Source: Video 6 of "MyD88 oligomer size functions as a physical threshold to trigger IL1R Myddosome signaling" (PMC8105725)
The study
The authors use live imaging of gene-edited mouse EL4.NOB1 lymphoma T cells to study how the signalling adaptor MyD88 and the kinases IRAK4 and IRAK1 behave at the cell surface when the IL1 receptor is stimulated. Cells are dropped onto a glass-supported lipid bilayer carrying freely diffusing IL1β, which acts as the stimulus.

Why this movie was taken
It compares cells with and without each kinase. Three panels side by side, labelled in the frames: wild type (left), IRAK1 knockout (middle), IRAK4 knockout (right). All express MyD88 tagged with GFP at its own gene; knockouts were made by CRISPR/Cas9 in this line. Greyscale is MyD88-GFP, imaged by TIRF, so only signal close to the bilayer is seen. Cells land during the movie. White boxes mark example cells shown in the paper's figure. The printed clock runs from 0 to 1500 s; exact frame interval not stated for this movie. Scale bar 5 µm.

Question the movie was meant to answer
Does losing IRAK1 or IRAK4 change the amount, brightness, distribution or persistence of MyD88-GFP at the cell surface over time, compared with wild type?

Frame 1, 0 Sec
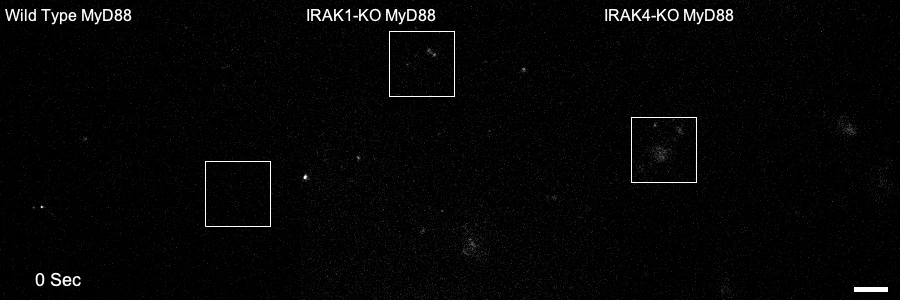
These T cells detect IL1β through a receptor pair, IL1R1 and IL1RAP, whose cytoplasmic TIR domains come together when ligand binds. In the established model, MyD88 docks there from the cytosol through its own TIR domain and oligomerises through its death domain. IRAK4 and then IRAK1 stack onto that oligomer to form the Myddosome, which signals toward NF-κB. Here the IL1β is mobile in the bilayer, so receptors engage it only where a cell touches down, and MyD88-GFP gathering there should appear as puncta above a dim cytosolic haze. Removing each kinase tests whether IRAK4 and IRAK1 merely ride on the MyD88 assembly or also control its size, number and lifetime.

At 0 s the system is close to unstimulated, with most cells probably not yet down. The wild-type boxed area holds no detectable MyD88, and only a few isolated spots lie elsewhere in that panel. A few knockout cells seem to be making first contact: faint, diffuse patches, some grainy, in both knockout panels probably mark cytosolic MyD88 entering the TIRF zone. The few small puncta, including those in both knockout boxes, could be early MyD88 assemblies or stray fluorescent particles. Landing is unsynchronised, so these differences do not yet reveal a kinase effect.

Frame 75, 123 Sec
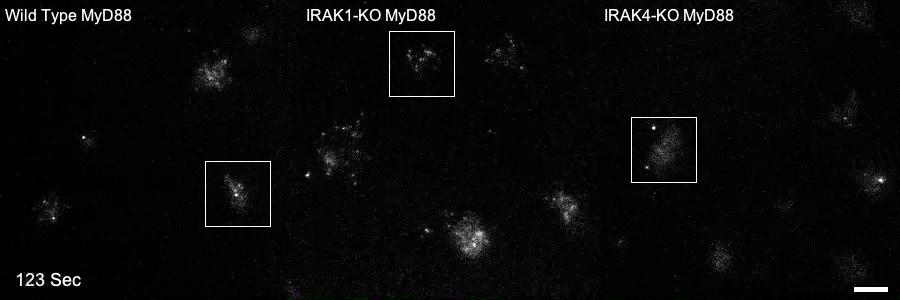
Cells of all three genotypes are now settling onto the IL1β bilayer and bringing MyD88 to the contact, so neither kinase is needed for MyD88 to reach the membrane or form puncta. The boxed wild-type cell touches down by about 20 s as a faint streak, then brightens and holds a distinct punctum by 123 s, probably MyD88 assembling on clustered receptors.

The boxed IRAK1-knockout cell goes from a few puncta to a scattered group with little haze, which makes stray particles unlikely there. Its larger neighbour first spreads and brightens diffusely, then shows brighter spots by 123 s.

IRAK4-knockout footprints stay mostly smooth, but the boxed cell gains two compact spots at its edge, the brighter by about 103 s, and another cell gains one. Without IRAK4 to cap the oligomer, MyD88 might keep growing in a few assemblies, but two minutes of staggered landings cannot establish that. The diffuse signal mainly reports cytosol and close contact.

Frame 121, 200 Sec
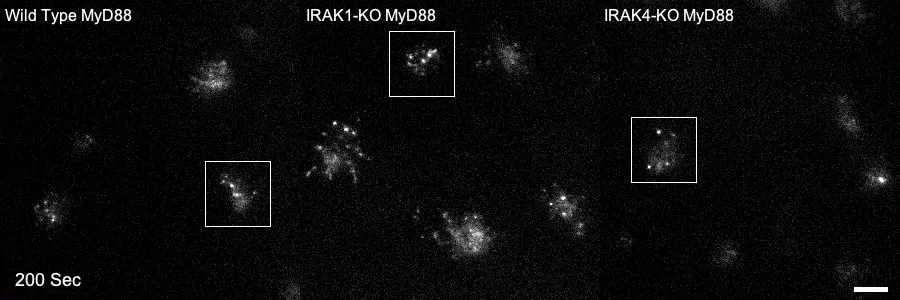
MyD88 assemblies are now growing and persisting in the IRAK1 knockouts, so IRAK1 is not needed for MyD88 to build up at the membrane or stay there. In the boxed IRAK1-knockout cell, dim scattered puncta give way to several brighter, compact ones by about 173–186 s. Its large neighbour keeps a row of puncta at its edge that brighten from about 160 s, probably as receptors there capture more mobile IL1β and add MyD88.

The boxed wild-type cell turns over more: its main punctum lasts, a second fades by about 160 s, and others appear by 200 s. Fading could mean disassembly of small, unstable oligomers or membrane lifting out of the TIRF zone.

The boxed IRAK4-knockout cell retains its two edge puncta and gains one or two faint ones as its haze thins. Few but long-lived assemblies fit reduced capping, but these puncta are no brighter than the IRAK1-knockout ones, so unchecked growth is not yet evident.

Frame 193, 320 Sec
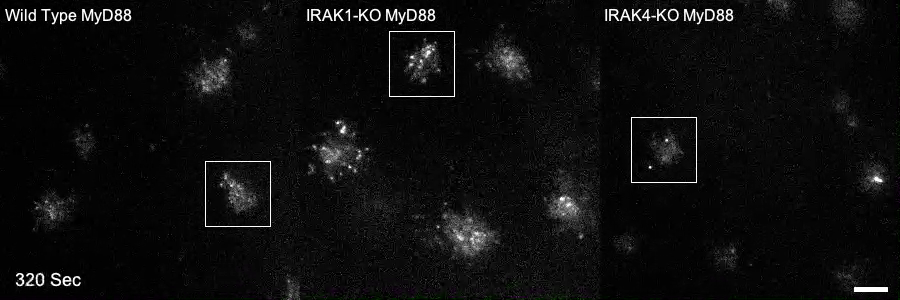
MyD88 assemblies persist in all three genotypes over this interval, so lifetime does not yet separate them. The boxed wild-type cell loses its central punctum from about 260 s, leaving a grainy patch with dim spots. Two puncta at its narrow end, present since about 160 and 200 s, last throughout, and the younger one brightens. The footprint widens meanwhile, so the loss is local: disassembly, or bleaching of MyD88 that is not replaced, explains it better than the cell lifting away.

The IRAK1-knockout cells keep many bright puncta. In the right-hand one, scattered puncta give way to a tight group at one edge, perhaps as mobile receptor-IL1β complexes are drawn together. Rising out-of-focus haze there makes total brightness unreliable.

The boxed IRAK4-knockout cell carries one edge punctum about 1.7 µm inward in two minutes, as expected if cortical actin flow transports a receptor-linked assembly. The other stays almost fixed while the haze shrinks away from it, perhaps held at a separate small contact. Another IRAK4-knockout cell holds one elongated, very bright cluster throughout, better support for few, large MyD88 assemblies without IRAK4.

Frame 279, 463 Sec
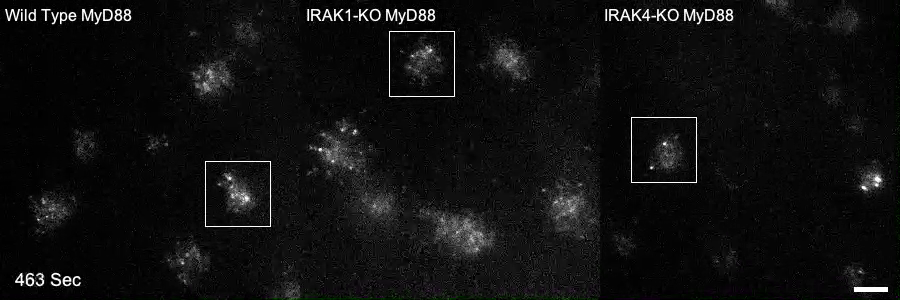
The boxed wild-type cell adds MyD88 assemblies while keeping older ones, so its earlier loss did not end the response. From about 366 s its broad end regains bright puncta, several clustered by 463 s, and the two at its narrow end persist. These are probably new assemblies on receptors still bound to IL1β, because bleached assemblies in this study's wild-type FRAP movie recover little within a minute. Another wild-type cell lands during the interval and gains puncta by 463 s.

The IRAK1-knockout cells move the other way. Bright puncta in the boxed and right-hand cells dim, and the large left-hand cell keeps fewer by 463 s, through disassembly, bleaching or membrane lift. A newcomer, visible from about 343 s, stays mostly diffuse.

In IRAK4 knockouts, both puncta of the boxed cell persist. The far-right cell starts a separate spot from about 370 s, which brightens, and its elongated cluster resolves into two by about 450 s, so the cell both adds and splits assemblies. Two hazy IRAK4-knockout cells each show a brief spot near 420–450 s, one gone by 450 s, so early MyD88 assemblies can also be unstable without IRAK4.

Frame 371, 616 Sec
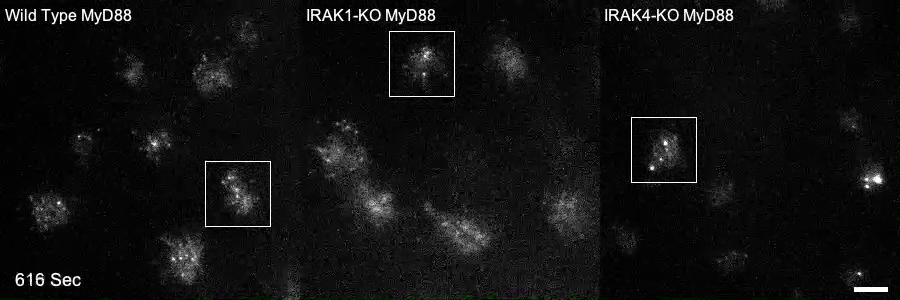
MyD88 assemblies without IRAK4 are both lasting and growing, while wild-type cells replace some of theirs and keep others. In the boxed IRAK4-knockout cell, the inner and outer puncta persist and brighten, and by about 600 s two dimmer spots appear, one beside the inner punctum and one toward the outer. The far-right cell's cluster persists and intensifies, and a cell at the field's lower edge holds a punctum from about 480 s. Continued MyD88 addition to uncapped oligomers would explain this, though coalescing receptor clusters could too.

The boxed wild-type cell loses bright puncta from its broad end by about 513 s and gains a central one by 593 s, while one at its narrow end lasts. The cell below gains several bright puncta from about 510 s, and a small neighbour builds a central one, so assembly continues as contacts mature.

Most IRAK1-knockout cells drift toward haze. The boxed cell's bright group shrinks after 513 s to a close pair, but a separate punctum at its opposite side brightens from about 540 s and stays bright at 616 s, so assembly has not stopped.

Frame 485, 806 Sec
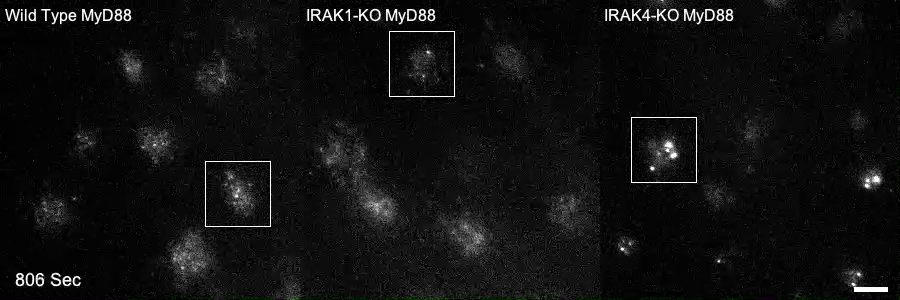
Without IRAK4, MyD88 is now building into larger, brighter assemblies, and in more than one cell. In the boxed IRAK4-knockout cell, the spot beside the inner punctum brightens by about 680 s. New spots appear nearby around 713 s, brighten quickly by 743 s and crowd into large clusters by 806 s. This probably combines continued MyD88 addition with receptor complexes drawn together. The spot nearer the outer punctum fades, so not every assembly here is long-lived. A hazy IRAK4-knockout cell below, which until now showed only brief spots, gains a lasting punctum near 690 s and several by 750 s. The far-right cluster persists.

In the boxed wild-type cell, the newer central punctum also lasts and is brightest around 750–780 s, while those at the narrow end dim. The cell below loses most of its bright ones. Most IRAK1 knockouts fade to haze, but the boxed cell keeps two puncta, one still bright at 806 s.

In this field only IRAK4 knockouts form such large clusters, consistent with IRAK4 limiting MyD88 growth. Size alone is not diagnostic, though: a MyD88-GFP cell without a reported knockout, in the study's IL1β movie, also builds large bright clusters by 700–840 s.

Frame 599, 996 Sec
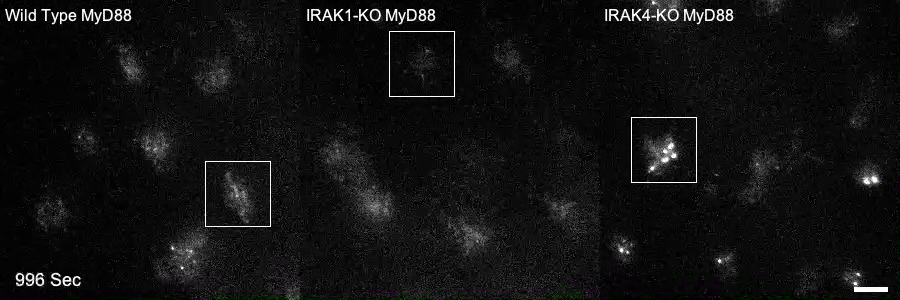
The IRAK4-knockout cells now mainly maintain their large MyD88 assemblies. The boxed cell's bright cluster resolves into about four compact bodies by 900 s, which stay separate and bright through 996 s beside the lasting outer punctum, so crowding there was not complete fusion. In the far-right cell, two neighbouring spots draw together and become one between about 790 and 830 s, leaving two bright bodies. In EL4 MyD88-GFP cells with the kinases unperturbed, Myddosomes likewise coalesce and sometimes split again (PMC10561168), so merging and MyD88 addition probably both contribute to size. A lower cell brightens its main punctum as its footprint spreads. A hazy neighbour, present since about 744–780 s, spreads, changes shape and shows small puncta only from about 940 s, so assembly can lag contact by minutes.

The boxed wild-type cell keeps its central punctum throughout, while those at its narrow end fade. The cell below holds one punctum from about 820 s, with a second emerging by 996 s.

The boxed IRAK1-knockout cell loses its upper punctum after about 960 s but keeps the lower one, dimmer. Its neighbours stay diffuse, although bleaching or membrane lift may contribute.

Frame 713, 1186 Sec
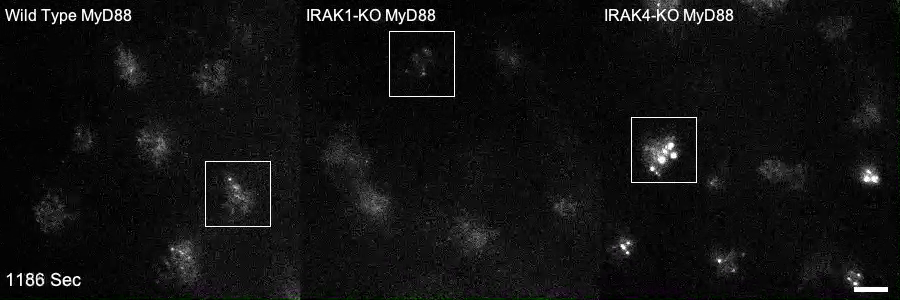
IRAK4-knockout cells are holding their large MyD88 assemblies while still starting new ones. The boxed cell's four compact bodies keep their arrangement and remain at the display ceiling, and one broadens, so further MyD88 addition is possible but its amount cannot be judged. A small spot appears near the outer punctum by about 1153 s and remains. The far-right cell gains a third body by about 1125 s. The small cell beside the box forms a punctum by 1116–1153 s that then dims, and the hazy neighbour shows one or two puncta that come and go, brightest near 1020–1032 s. New assemblies can therefore still be unstable without IRAK4. The lower cell keeps its long-lived punctum and gains dimmer ones by 1186 s.

The boxed wild-type cell's central punctum lasts but weakens, and a new one brightens at its narrow end by 1186 s. The cell below keeps two puncta for most of the interval, dimmer at the end.

The boxed IRAK1-knockout cell keeps one weak punctum throughout, joined by a brief second one around 1140–1170 s. Its neighbours stay diffuse. What separates IRAK4 loss is now the size and brightness of lasting assemblies more than persistence itself, probably because uncapped oligomers grow further.

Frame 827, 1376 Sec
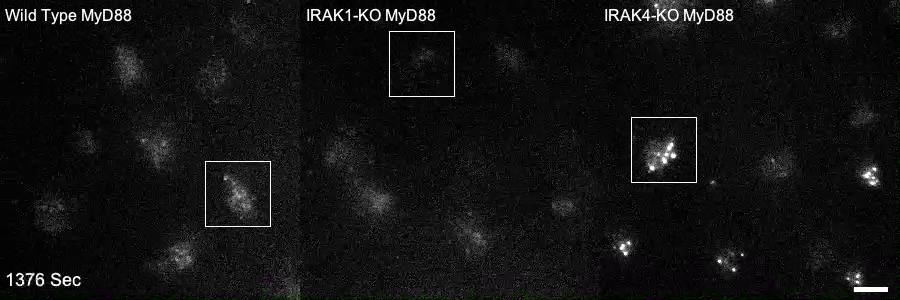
IRAK4-knockout cells are now reshaping their large MyD88 assemblies as well as adding to smaller ones. In the boxed cell, the small spot beside the outer punctum is last distinct near 1215 s while the outer body broadens until about 1260 s, probably through merging. The largest inner body goes the other way, resolving into two by about 1245 s. The far-right cell's three bodies likewise become five or more by about 1320 s. Large assemblies are therefore probably groups of smaller ones that can part, as Myddosome clusters do in other EL4 work (PMC10561168). In the lower cell, two dim puncta brighten, one by about 1220 s and the other by about 1310 s, and both last, as expected if MyD88 keeps joining them. The hazy neighbour's puncta vanish by about 1284 s and return from 1308 s. The small cell nearly fades out, then regains a spot from about 1330 s, perhaps by renewed contact.

Wild-type cells lose most distinct puncta but keep grainy footprints; in the boxed cell the central one stays weakly visible. The boxed IRAK1-knockout cell keeps its one lower punctum, fainter still. Diffuse MyD88 holds steady in the boxed wild-type cell, so lost contact cannot readily explain its decline, though bleaching of bound MyD88 may contribute.

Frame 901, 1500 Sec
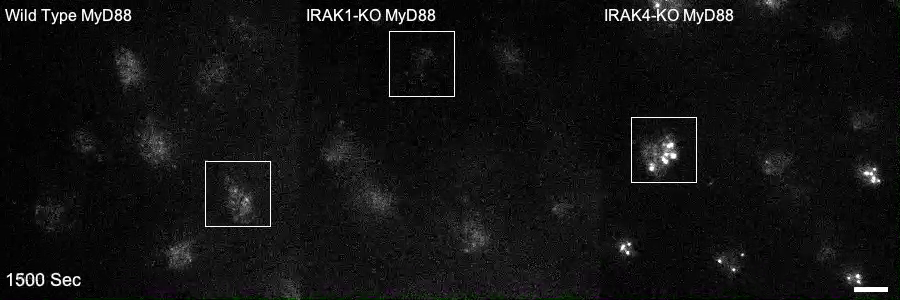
The IRAK4-knockout cells end the recording with their MyD88 assemblies still in place, so without IRAK4 these behave as long-lived structures. In the boxed cell, a small inner spot fades by 1396 s without visibly joining a neighbour. The large bodies and outer punctum persist while diffuse MyD88 widens from about 1440 s, probably as the cell spreads its contact. The two cells below keep their bright puncta, and the far-right cell its group of smaller bodies. Not every assembly is stable: the small cell's spot and those of the hazy neighbour keep coming and going.

Wild-type cells hold grainy, dim MyD88, though one punctum brightens again in the boxed cell from about 1440 s. The boxed IRAK1-knockout cell's single lower punctum stays faintly detectable almost to the end.

Bleaching may deepen both declines. These cells suggest that IRAK4, more than IRAK1, limits MyD88 assembly size, probably by capping the oligomer: in vitro, the IRAK4 death domain converts MyD88 death-domain filaments into the discrete Myddosome complex (PMC7054835). This movie does not test kinase activity; elsewhere, kinase-dead IRAK4 does not disrupt MyD88 oligomerization or its co-assembly with IRAK4 in EL4 cells (PMC13687090).

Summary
T cells detect bilayer IL1β through IL1R1–IL1RAP, whose clustered TIR domains recruit MyD88. In the established model, MyD88 oligomerises and IRAK4, then IRAK1, stacks onto it to form the Myddosome. At 0 s few cells show MyD88 at the contact; by 123 s all three genotypes form puncta.

Wild-type cells assemble many small MyD88 puncta. Most come and go, but some last: in the boxed cell, narrow-end puncta persist from about 200 to beyond 600 s and a central one from about 575 s past 1000 s, weakening later. IRAK1-knockout cells assemble many bright puncta by 320 s and most turn hazy by 616 s, yet the boxed cell keeps one punctum from about 500 s almost to the end, increasingly faint.

IRAK4-knockout cells start with few puncta. The boxed cell builds large clusters by 806 s, which resolve into compact bodies by 900 s and persist to 1500 s, with one dividing near 1245 s. Several other cells carry bright, lasting clusters by 1186 s. MyD88 addition to uncapped oligomers, together with coalescence, probably explains this growth.

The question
Partly. Losing IRAK4 changes MyD88 clearly in this field: assemblies are fewer, larger and brighter, and concentrate in a few tight groups (compare panels at 616, 1186 and 1500 s). Across each panel, the longest-lived tenth of tracked bright puncta lasts at least about 550 s, against about 190 s in wild type and 180 s without IRAK1; about a third as many puncta are tracked. Long-lived puncta are not exclusive to IRAK4 loss, however, since each genotype holds some for over 300 s.

Losing IRAK1 still allows abundant assembly (320 s) but leaves no comparable large clusters (1186, 1500 s). Whether it modestly alters number or lifetime is unresolved.

Total MyD88 at the surface is also unresolved, because haze varies with contact and the brightest assemblies reach the display ceiling. Few cells, staggered landing, bleaching and possible differences in expression or display scaling limit the comparison. MyD88-GFP cells without a reported knockout form large bright clusters in another movie of this study, so how far such clusters depend on IRAK4 loss needs more cells. The movie does not measure signalling output.

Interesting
1. IRAK4-knockout assemblies become prominent late in the boxed cell, mainly after 616 s, although the far-right cell holds a bright cluster from about 120 s. MyD88 may nucleate normally but fail to stop growing; the cause is uncertain. In EL4 cells, kinase-dead IRAK4 does not disrupt MyD88 oligomerization or MyD88–IRAK4 co-assembly (PMC13687090), which favours a death-domain role. Track punctum intensity from each cell's landing, and re-express IRAK4, either catalytically dead or unable to bind MyD88.

2. Large IRAK4-knockout assemblies both merge and part: two spots in the far-right cell become one near 830 s, and its three bodies become five or more by about 1320 s. They are probably groups of smaller, stable units, as in EL4 cells with the kinases unperturbed (PMC10561168). Confidence is good that they rearrange, low on why. Photobleach single bodies, perturb actin, and co-image IL1β with super-resolution.

3. IRAK4-knockout cells respond unevenly: one hazy cell keeps contact from about 780 s yet shows only small puncta that come and go from about 940 s. Stable assembly may require a threshold of receptor or MyD88. The difference is visible, but the explanation is a guess. Measure receptor and MyD88 levels per cell and vary IL1β density.

